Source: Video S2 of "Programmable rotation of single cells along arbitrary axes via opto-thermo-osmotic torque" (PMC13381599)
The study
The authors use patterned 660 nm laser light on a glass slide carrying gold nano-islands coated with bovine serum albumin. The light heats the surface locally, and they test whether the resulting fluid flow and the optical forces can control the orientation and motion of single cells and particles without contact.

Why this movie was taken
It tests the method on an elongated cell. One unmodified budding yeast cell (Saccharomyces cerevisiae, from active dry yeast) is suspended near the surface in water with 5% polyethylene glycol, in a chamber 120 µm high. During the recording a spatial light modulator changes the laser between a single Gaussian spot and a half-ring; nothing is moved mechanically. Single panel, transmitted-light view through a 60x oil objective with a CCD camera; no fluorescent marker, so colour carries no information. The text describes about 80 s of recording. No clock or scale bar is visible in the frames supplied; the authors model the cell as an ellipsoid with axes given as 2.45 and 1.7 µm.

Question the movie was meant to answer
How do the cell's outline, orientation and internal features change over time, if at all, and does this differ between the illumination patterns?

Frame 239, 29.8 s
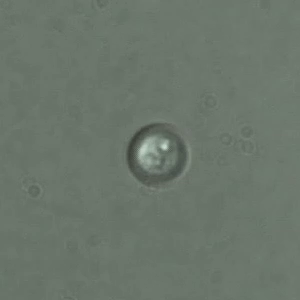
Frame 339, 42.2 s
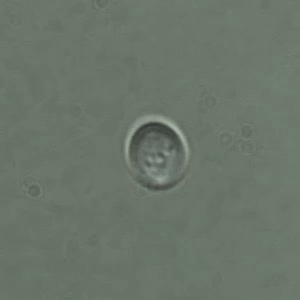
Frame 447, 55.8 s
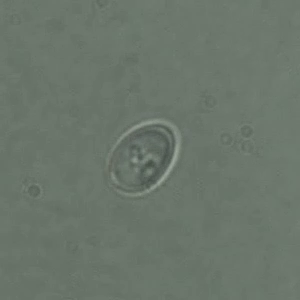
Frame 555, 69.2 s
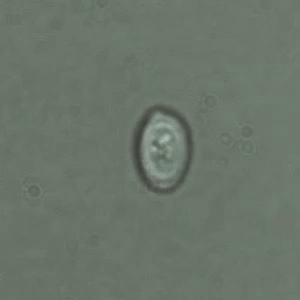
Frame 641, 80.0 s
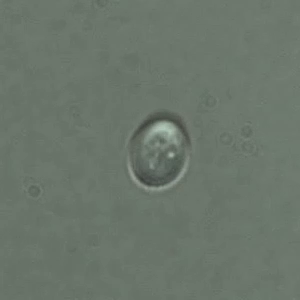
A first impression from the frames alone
The cell rolls more than twice as fast as it tumbles, so one unchanged shear flow cannot explain both. The notes time a steady roll at 1.25-1.75 s per turn and a full tumble at about 3.8-4.2 s. In established theory, a free prolate ellipsoid in simple shear can either log-roll or tumble end over end (Jeffery orbits). For an axis ratio of 1.4-1.44 the two periods should differ by only about 6-7%: tumble/roll = (r + 1/r)/2. The observed ratio is about 2.2-3.4. Inference: the mode switch is not simply the cell falling from one orbit of the same flow into another. Local shear must drop, an added torque must drive the roll or oppose the tumble, or the nearby wall must load the tumble much more than the roll. This gives a quantitative test of mechanism without seeing the laser pattern.

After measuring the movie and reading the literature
Yeast cell rolls faster than it tumbles
One yeast cell under a single laser spot turned about its long axis in about 1.25-1.75 s in the one stretch that could be timed, but took about 4.2 s to turn end over end under a half-ring of light, a difference the paper itself plots and links to the changed light pattern.

The limits come first. Only one of three rolling stretches can be timed. At 51-67 s the cell's granules recur (p=0.001), but at 2.5-19.5 s and 43.5-51 s the same test finds no rhythm (p=0.87 and 0.76). In the tumbling stretches the granules do not tell half a turn from a full one. No laser power, beam offset or height was varied or measured, so the cause is not tested by the movie.

What is seen, in one cell: during the readable roll, the granule pattern returns after 1.25-1.75 s in 24 of 47 frames, after two such turns in 17, and near 4 s in only 3. During both tumbling stretches, the round end-on view returns every 2.1 s (15 intervals). An elongated body is end-on twice per turn, so a full turn takes about 4.2 s. Forward matches exceed time-reversed ones in 75-89% of windows, against simple rocking. On that inference the roll is 2.4-3.4 times faster.

The paper already reports this. Fig. 4 gives 35.68 and 14.30 RPM, or 1.68 and 4.20 s, a ratio of 2.5, and Fig. S10 plots the cycles side by side. My timings agree with them.

The first reader's argument is formally right: a free ellipsoid of this shape in one simple shear flow would give a ratio of only 1.05-1.07. But the experiment changes the laser pattern between modes, so an unchanged flow was never in question. The paper attributes tumbling to optical lifting plus thermo-osmotic flow, torques of opposite sign over part of the cycle, and its bare-glass control stands up without tumbling (one cell). The rotation axis also differs in the pixels. The reader's wall-drag alternative could not be tested, because height is unknown; shape alone gives a drag factor of 1.32.

Replication is weak. In the single alga, the half-ring turn is 42 frames (116 of 123). Under the single spot, 8 of 12 usable frames favour 14-28 frames, but 4 favour 36-50, and the 42-frame lag correlates best overall. By eye the nucleus recurs at about 24 frames, but equal rates are not excluded.

What remains is the size of the ratio. By my approximate reading, the authors' model predicts 0.9-1.6. They admit that it overestimates tumbling and suggest added drag. Because roll rate depends on an unmeasured beam offset, this movie cannot say which load is missing.

Verdict: a real speed difference in one cell, already measured, plotted and qualitatively explained in the source paper.

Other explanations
1. One unchanged simple-shear flow, different Jeffery orbit: predicted ratio 1.05-1.07 at axis ratio 1.36-1.44 v 2.4-3.4. <2%; also excluded by design. If the half turn were a full turn the ratio 1.2-1.7 would still exceed it.
2. Shape and wall drag: free-space perpendicular/parallel drag ratio 1.32, the rest would need wall loading. No wall-drag calculation at a measured height was possible (height not measured), so the reader's own refuting test was not run. Contributor 60%; sole cause 10%. The alga cannot settle this.
3. Half turn taken for full turn: FOR, texture does not discriminate and the authors count identical contours, which repeat twice per turn in a symmetric body; AGAINST, two end-on views per turn by geometry, and the authors' 14.3 RPM equals two of my recurrences. 7%.
4. Rocking: forward matching wins in 75-89% of windows, so 11-25% go the other way. 4%.
5. True roll near 4 s in 51-67 s: best lag in 3 of 47 frames. 3%. Not testable in the other two roll stretches.
6. Aliasing at 0.25 s: would make the roll faster. <5%.
7. Beam offset sets the roll rate: simulated 0-50 RPM for 0-1 um. Compatible with the best explanation; the offset was not measured.

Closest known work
Nearest: PMC13381599, the source (opened): same rates, same ratio plotted, same explanation in kind. Left as new: only the Jeffery comparison, and setting the two model curves against each other as a ratio.
PMC10189788 (passages opened): review; out-of-plane rotation of yeast by opto-thermo-osmotic flow, rate depends on power; no roll-to-tumble comparison in the passages read.
PMC13161375 (passages opened): out-of-plane rotation by helical thermoviscous flows; no such comparison in the passages read.
PMC12893283 (abstract only): switchable in-plane and out-of-plane torques. PMC5082759, PMC5869621 (abstracts only): near-wall reorientation of bacteria or rods; no matching test.

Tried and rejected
Mirror correlation for half v full turn: no peak beyond the shortest lags. Half- v full-turn interior lag: no difference. Roll timing in 2.5-19.5 s and 43.5-51 s: no periodicity, while the same test succeeds in 51-67 s. Alga as a clean replicate: withdrawn to tentative, since 42 frames fits both modes; my earlier statement that the alga rules out shape or wall effects is dropped. Bare-glass texture measure gave a weak peak at 38 frames though the cell visibly stands still, so weak peaks carry no weight. Bead controls and wall drag at measured height cannot be run here.

